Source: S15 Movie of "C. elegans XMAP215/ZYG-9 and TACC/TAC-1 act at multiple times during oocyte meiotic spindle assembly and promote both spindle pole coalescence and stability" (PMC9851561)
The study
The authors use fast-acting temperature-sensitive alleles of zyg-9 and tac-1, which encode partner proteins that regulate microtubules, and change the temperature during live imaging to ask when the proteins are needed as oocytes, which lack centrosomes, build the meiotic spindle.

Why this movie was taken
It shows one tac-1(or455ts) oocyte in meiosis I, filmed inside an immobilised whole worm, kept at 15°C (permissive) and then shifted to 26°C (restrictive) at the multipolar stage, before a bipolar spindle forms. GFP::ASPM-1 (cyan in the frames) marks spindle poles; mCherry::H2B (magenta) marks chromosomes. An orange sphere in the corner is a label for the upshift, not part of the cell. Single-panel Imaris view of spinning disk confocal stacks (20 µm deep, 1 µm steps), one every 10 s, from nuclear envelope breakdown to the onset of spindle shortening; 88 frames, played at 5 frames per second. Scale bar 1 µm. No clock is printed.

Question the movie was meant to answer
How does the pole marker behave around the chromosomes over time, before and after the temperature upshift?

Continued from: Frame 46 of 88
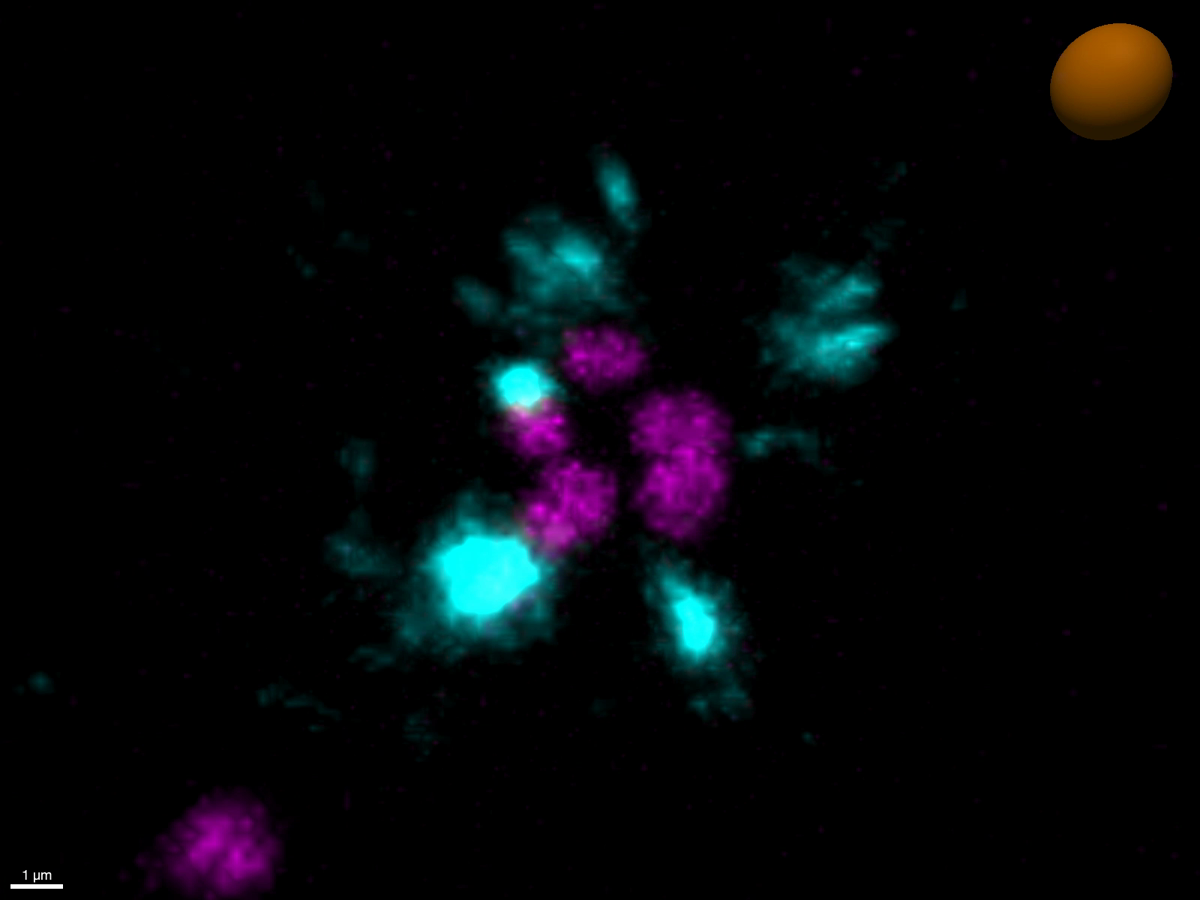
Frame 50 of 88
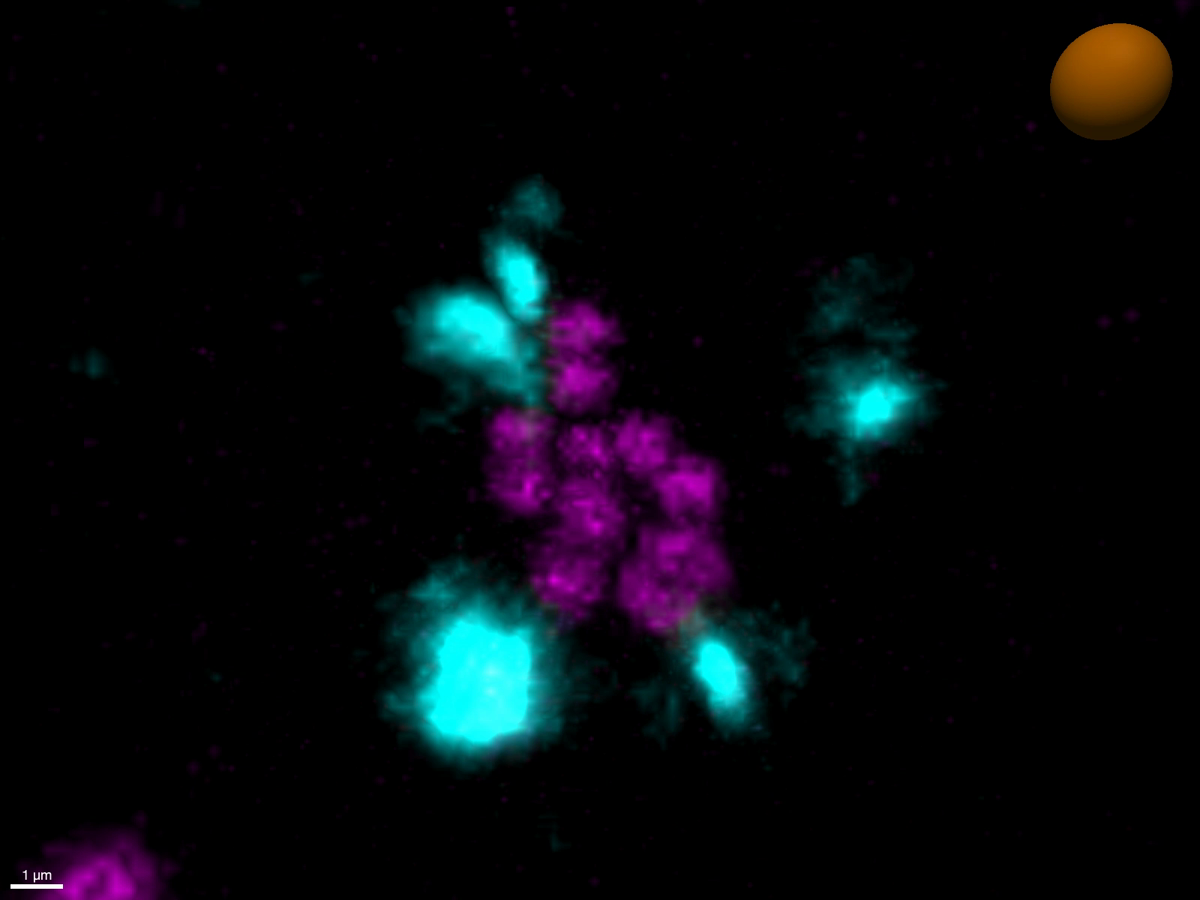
The oocyte regains ground over these 40 seconds, as the two sites that had just parted are drawn together again. The compact GFP::ASPM-1 focus slides off its bivalent toward the dim patch, and the two merge into a streaky mass; by about 180 seconds after the upshift this has brightened and resolved into two abutting foci, so their identities can't be traced. The earlier separation was therefore a temporary reversal, and fusion is still incomplete.

The far-side streaks also condense into one focus, while the strongest pole enlarges, suggesting that minus-end clustering remains active with TAC-1 impaired.

The nearer of the paired sites goes from roughly 4 to 7 µm from the strongest pole as the bivalents change from a ring into an elongated array. Several bivalents now look two-lobed, probably homologs coming under tension between poles, though rotation could also reveal this. The far-side focus and the smaller focus beside the strongest pole persist, and still prevent bipolarity.

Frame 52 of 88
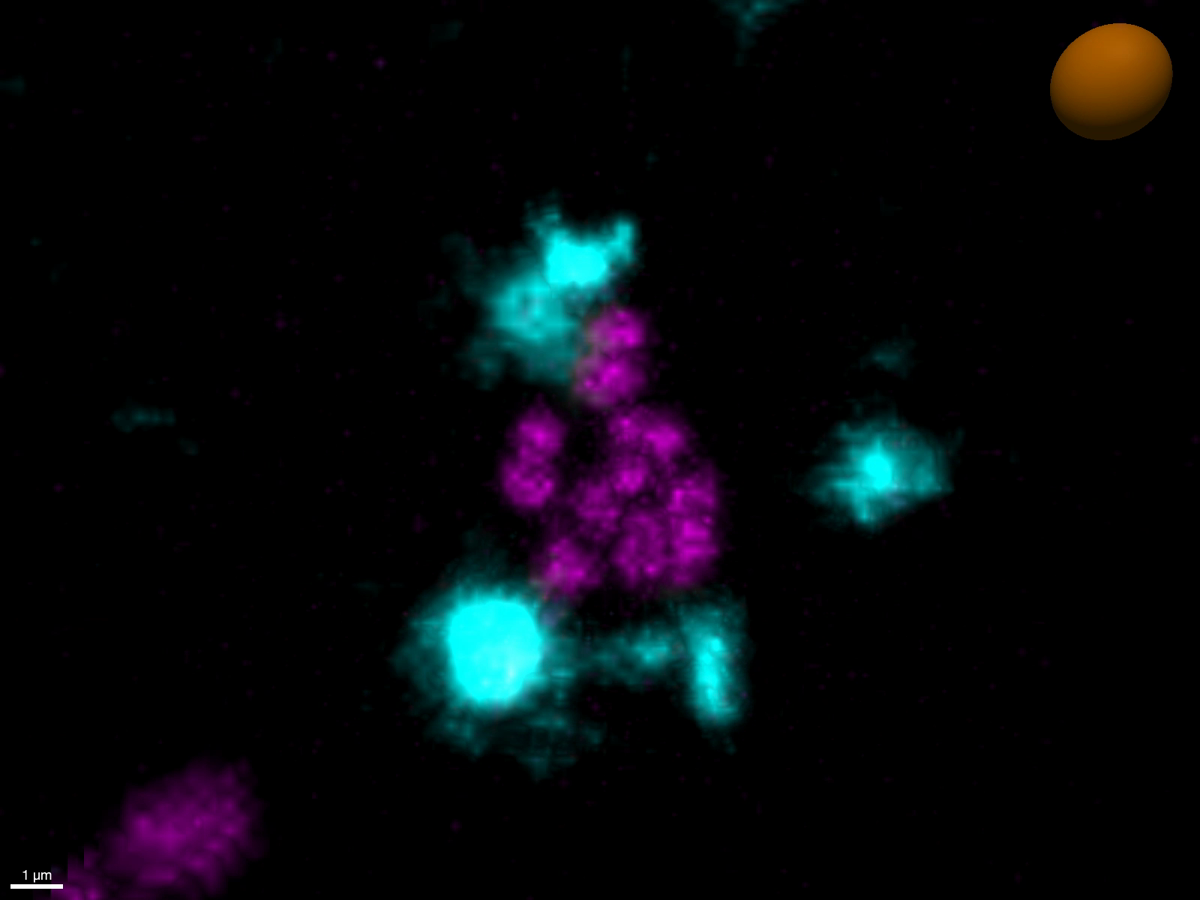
The oocyte keeps its multipolar layout while redistributing pole material, with tightening at one site accompanied by loosening at others. In the pair beside the end bivalent, the two foci draw slightly apart after 10 seconds, then overlap again. By about 200 seconds after the upshift, one is a bright, horned GFP::ASPM-1 mass while its partner has spread into dim haze. Material may be passing to the stronger site, although overlap in depth cannot be excluded.

Across the bivalents, the smaller focus near the strongest pole goes from a compact oval to a dimmer, frayed rod, and a patchy bridge of ASPM-1 now reaches toward that pole. The bridge probably marks bundles whose minus ends are being gathered between the two sites, but they remain over 4 µm apart. The far-side focus also shifts and becomes more ragged without joining.

The bivalents pack slightly closer, and one flanking bivalent is clearly two-lobed, supporting the idea that homologs are under tension. Clustering still operates, but it has not secured two poles.

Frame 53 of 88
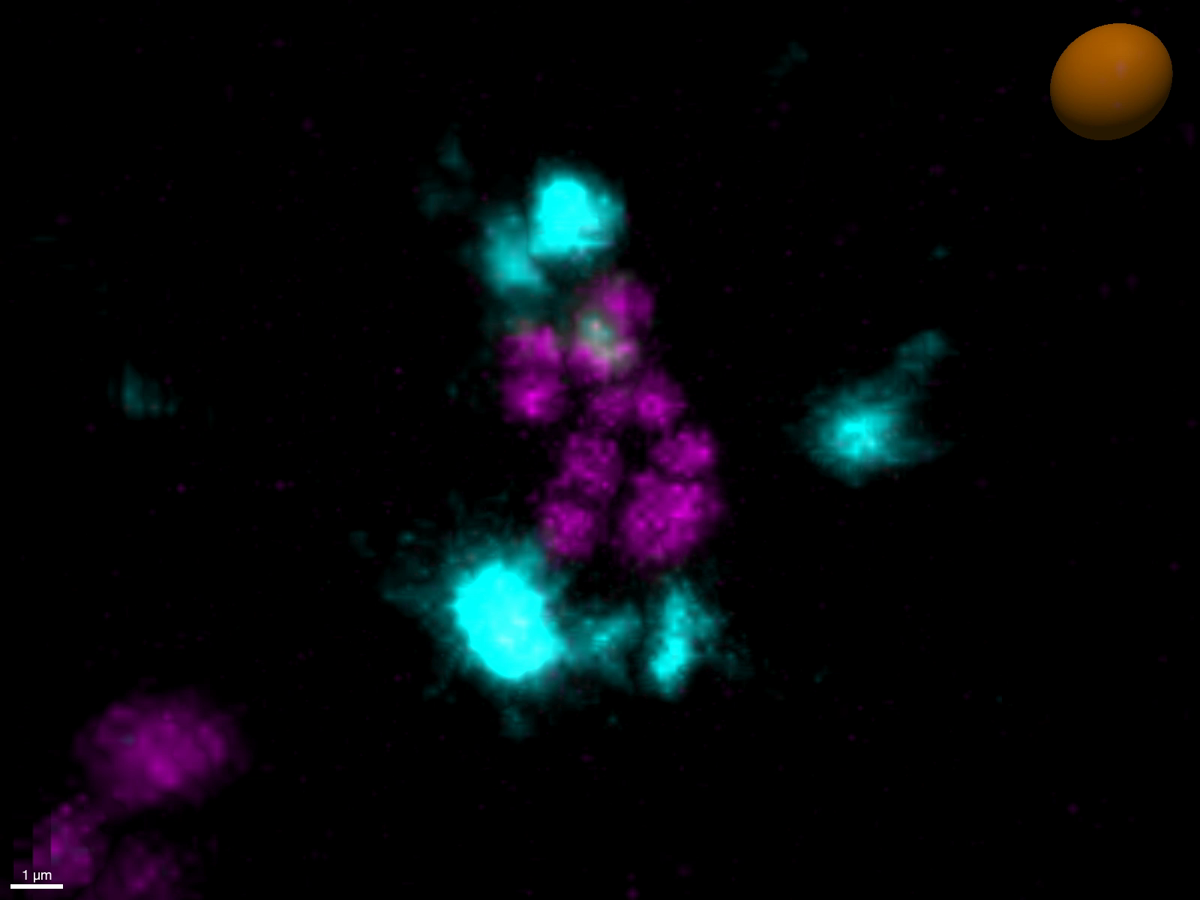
The oocyte tightens pole material at both ends of the chromosome array over these 10 seconds, about 210 seconds after the upshift. The horned GFP::ASPM-1 mass rounds up, and its hazy partner recondenses into a small abutting focus. That weakens my suggestion that the partner was giving up its material; it may have been only briefly unfocused.

Across the bivalents, the frayed rod and the strongest pole close from about 4.3 to 3.4 µm with the patchy bridge still between them, consistent with motors drawing linked minus ends together, although rotation could shorten this distance too. The two ends remain nearly 8 µm apart.

The flanking bivalent moves about 1 µm toward the paired foci, relative to the strongest pole, and more bivalents resolve into two lobes, probably reflecting tension or a more favourable view. Faint ASPM-1 now overlaps the end bivalent, perhaps at another depth. The layout leans toward bipolar, but the far-side focus remains separate.

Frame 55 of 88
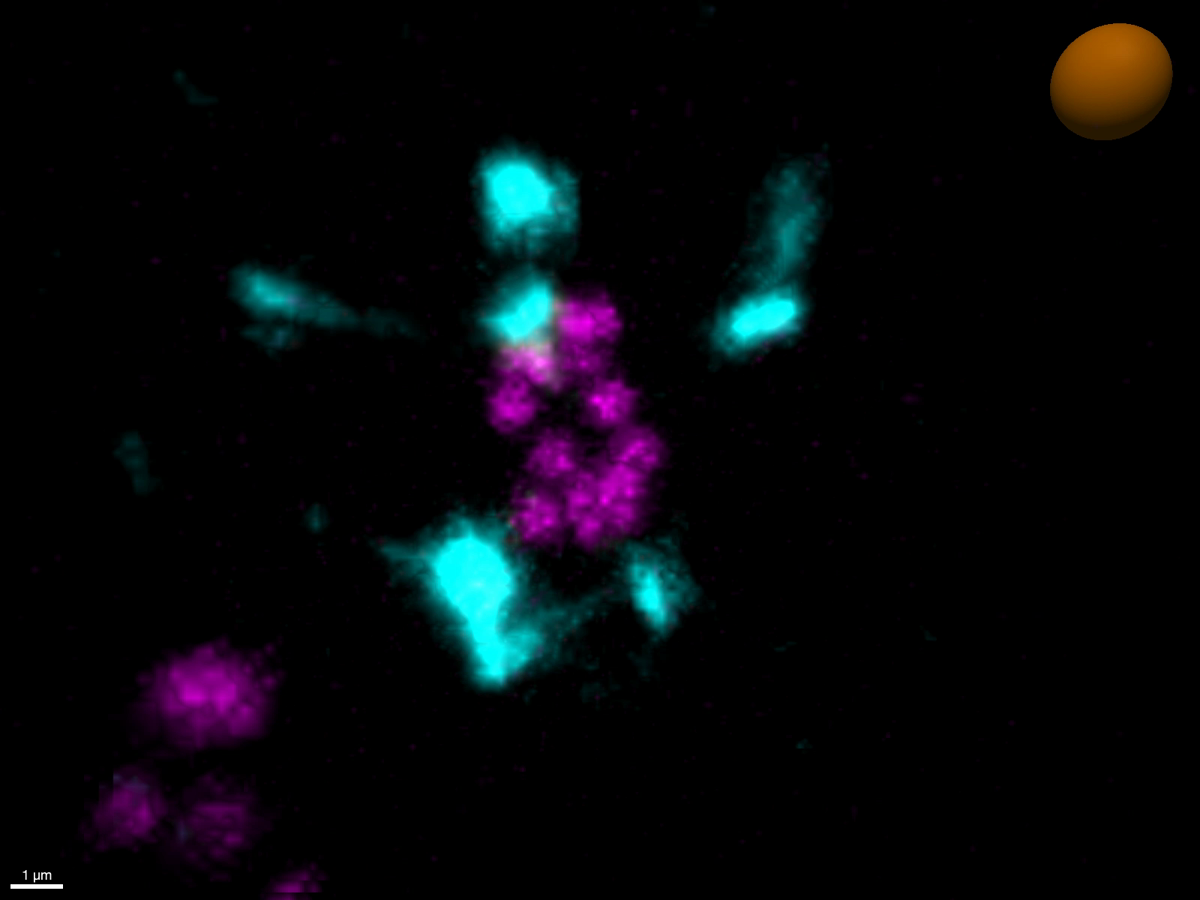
The oocyte loses ground again by about 230 seconds after the upshift, as pole material splits and spreads at both ends of the chromosomes. The paired foci part from roughly 1.3 to 2.2 µm. The outer one stays compact, while its partner smears toward the flanking bivalent and then condenses against it into a bright, separate GFP::ASPM-1 site. This weakens my reading that the layout was leaning bipolar.

A strand nearly 4 µm long also appears within 10 seconds out beyond this end, then brightens at its outer tip. It may be a newly bundled or expelled set of microtubules, although material swinging in from another depth could look as sudden.

Across the bivalents, the strongest pole draws out into a tail, and its approach to the smaller focus stalls near 3.4 µm. The far-side focus sharpens and moves about 1.5 µm closer to the outer pole, trailing a streak, so local focusing survives. Cohesion between sites seems to be what fails, as expected if TAC-1 stabilises poles.

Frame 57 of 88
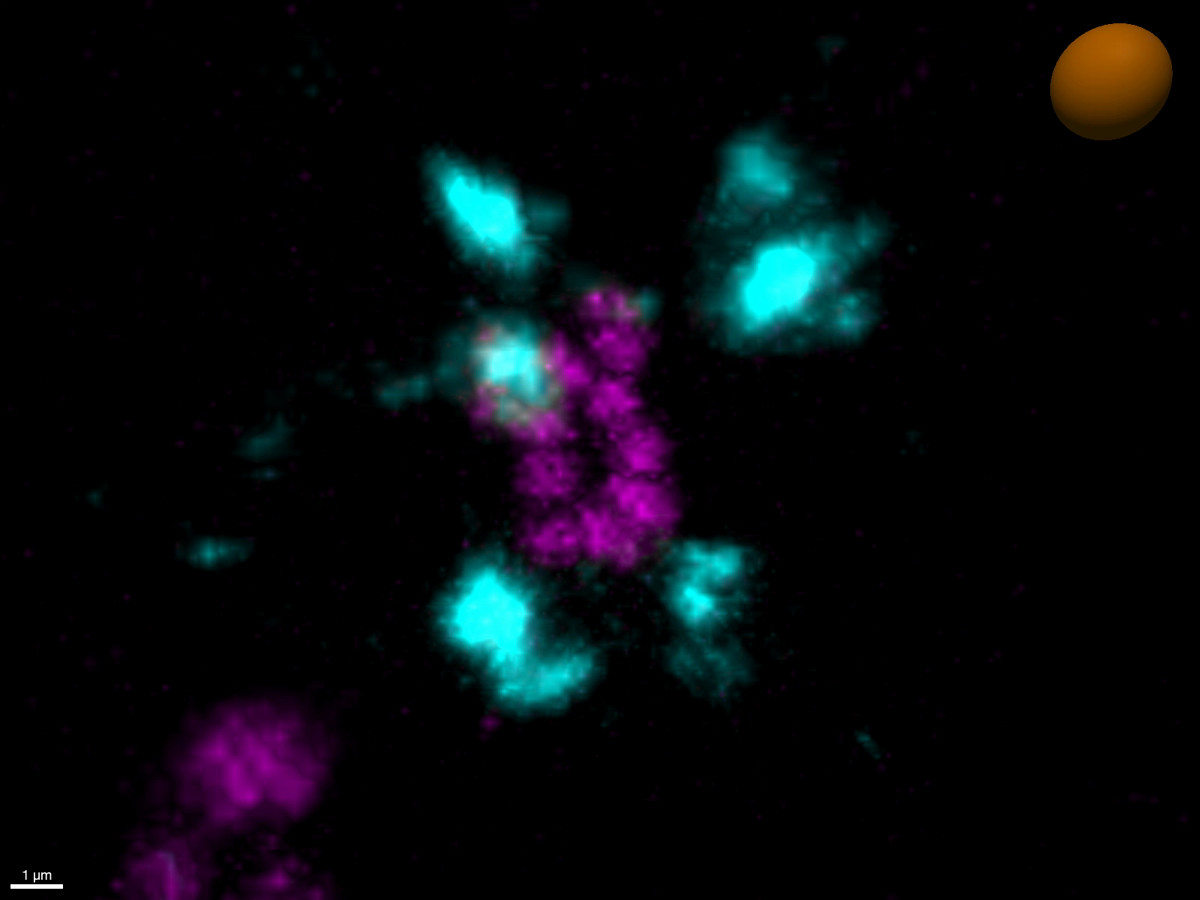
The oocyte's pole sites keep drifting apart, and by about 250 seconds after the upshift links on both sides of the bivalents have weakened. The paired foci separate further, from about 2.2 to 2.9 µm. The inner one slides over a bivalent, dims, then rebrightens there, so it now overlaps the chromosomes in projection instead of capping that end.

Across the bivalents, the GFP::ASPM-1 bridge fades as the smaller focus forks and moves from roughly 3.4 to 4.2 µm from the strongest pole, whose tail curls alongside it. Crosslinking between these sites is probably giving way, though tilt could exaggerate the distances.

The far-side focus gains a broad, ragged halo and stops approaching the outer pole, while the long strand fades and leaves scattered fragments, probably an unstable microtubule bundle coming apart.

The bivalents remain together as an elongated loop. Bright cores persist, so minus ends still cluster locally, but at least five sites compete. This supports failing cohesion between sites, although only a control could tie it to TAC-1.

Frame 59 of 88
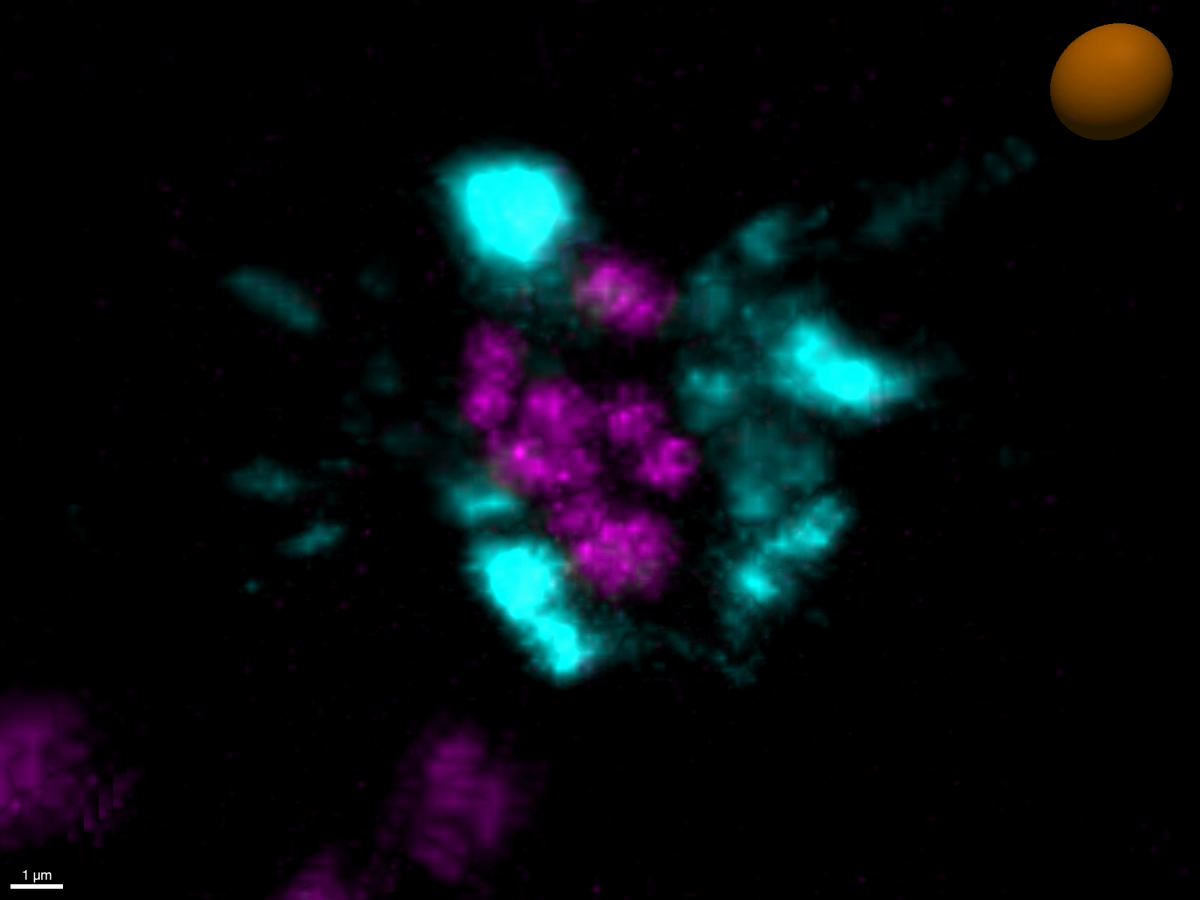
The oocyte strengthens two opposing poles while losing focus along both flanks, about 270 seconds after the upshift. The outer pole grows into a rounded mass over 2 µm wide, and the strongest pole's tail condenses into a bright lobe, so minus ends still gather at both ends, about 7 µm apart.

The inner GFP::ASPM-1 site dims within 10 seconds, spreads across its bivalent, and probably reappears as a small patch under 2 µm from the strongest pole. If so, this material has crossed from one end of the chromosomes to the other, although separate loss and new assembly would look similar.

On the opposite flank, the far-side focus first compacts, then stretches into a rod trailing strands. The smaller focus also elongates, and patchy ASPM-1 spans the gap between them as it narrows from roughly 6 to 4 µm. Their bundles may be linking, but without tightening.

The end bivalent also pulls away from the others, probably under uneven forces. Failure now extends to focusing within sites as well as cohesion between them.

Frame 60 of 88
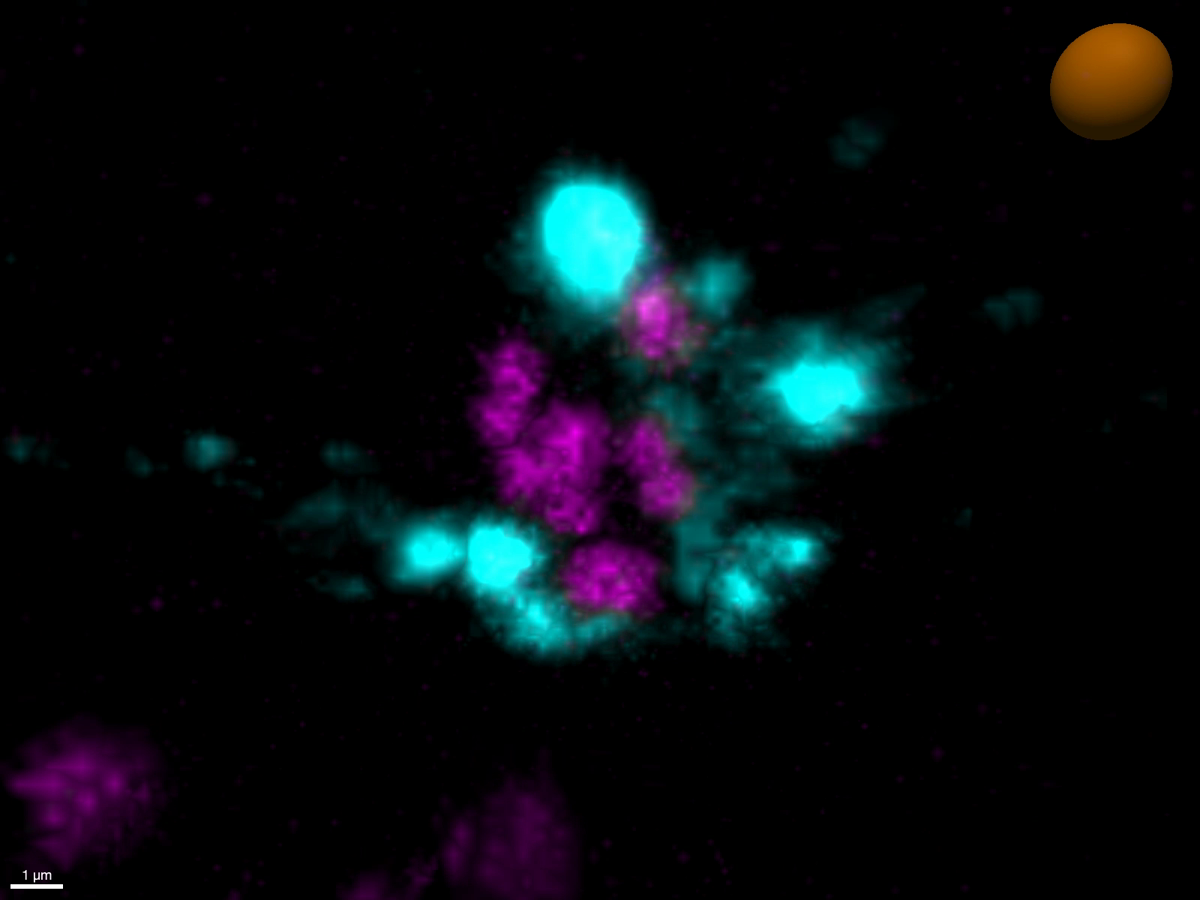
The oocyte sharpens two of its poles while the strongest one breaks up, about 280 seconds after the upshift. Over these 10 seconds, the far-side rod retracts into a compact GFP::ASPM-1 focus and moves from roughly 7 to 5 µm from the rounded outer pole. This recovery shows that minus-end focusing within a site can still be regained, though the approach could partly be rotation.

Across the bivalents, the strongest pole's bright lobe loosens into a dim arc under the nearest bivalent, while a second bright focus abuts the pole on its outer side. That focus may be the small patch seen there before, now brighter and displaced, or pole material that has split off. The neighbouring rod also resolves into two spots, so this end is more fragmented than before.

Gaps widen around several bivalents, and the end bivalent now lies against the outer pole, probably because competing poles pull or push unequally. Local clustering and fragmentation thus continue side by side, without a stable bipolar axis.

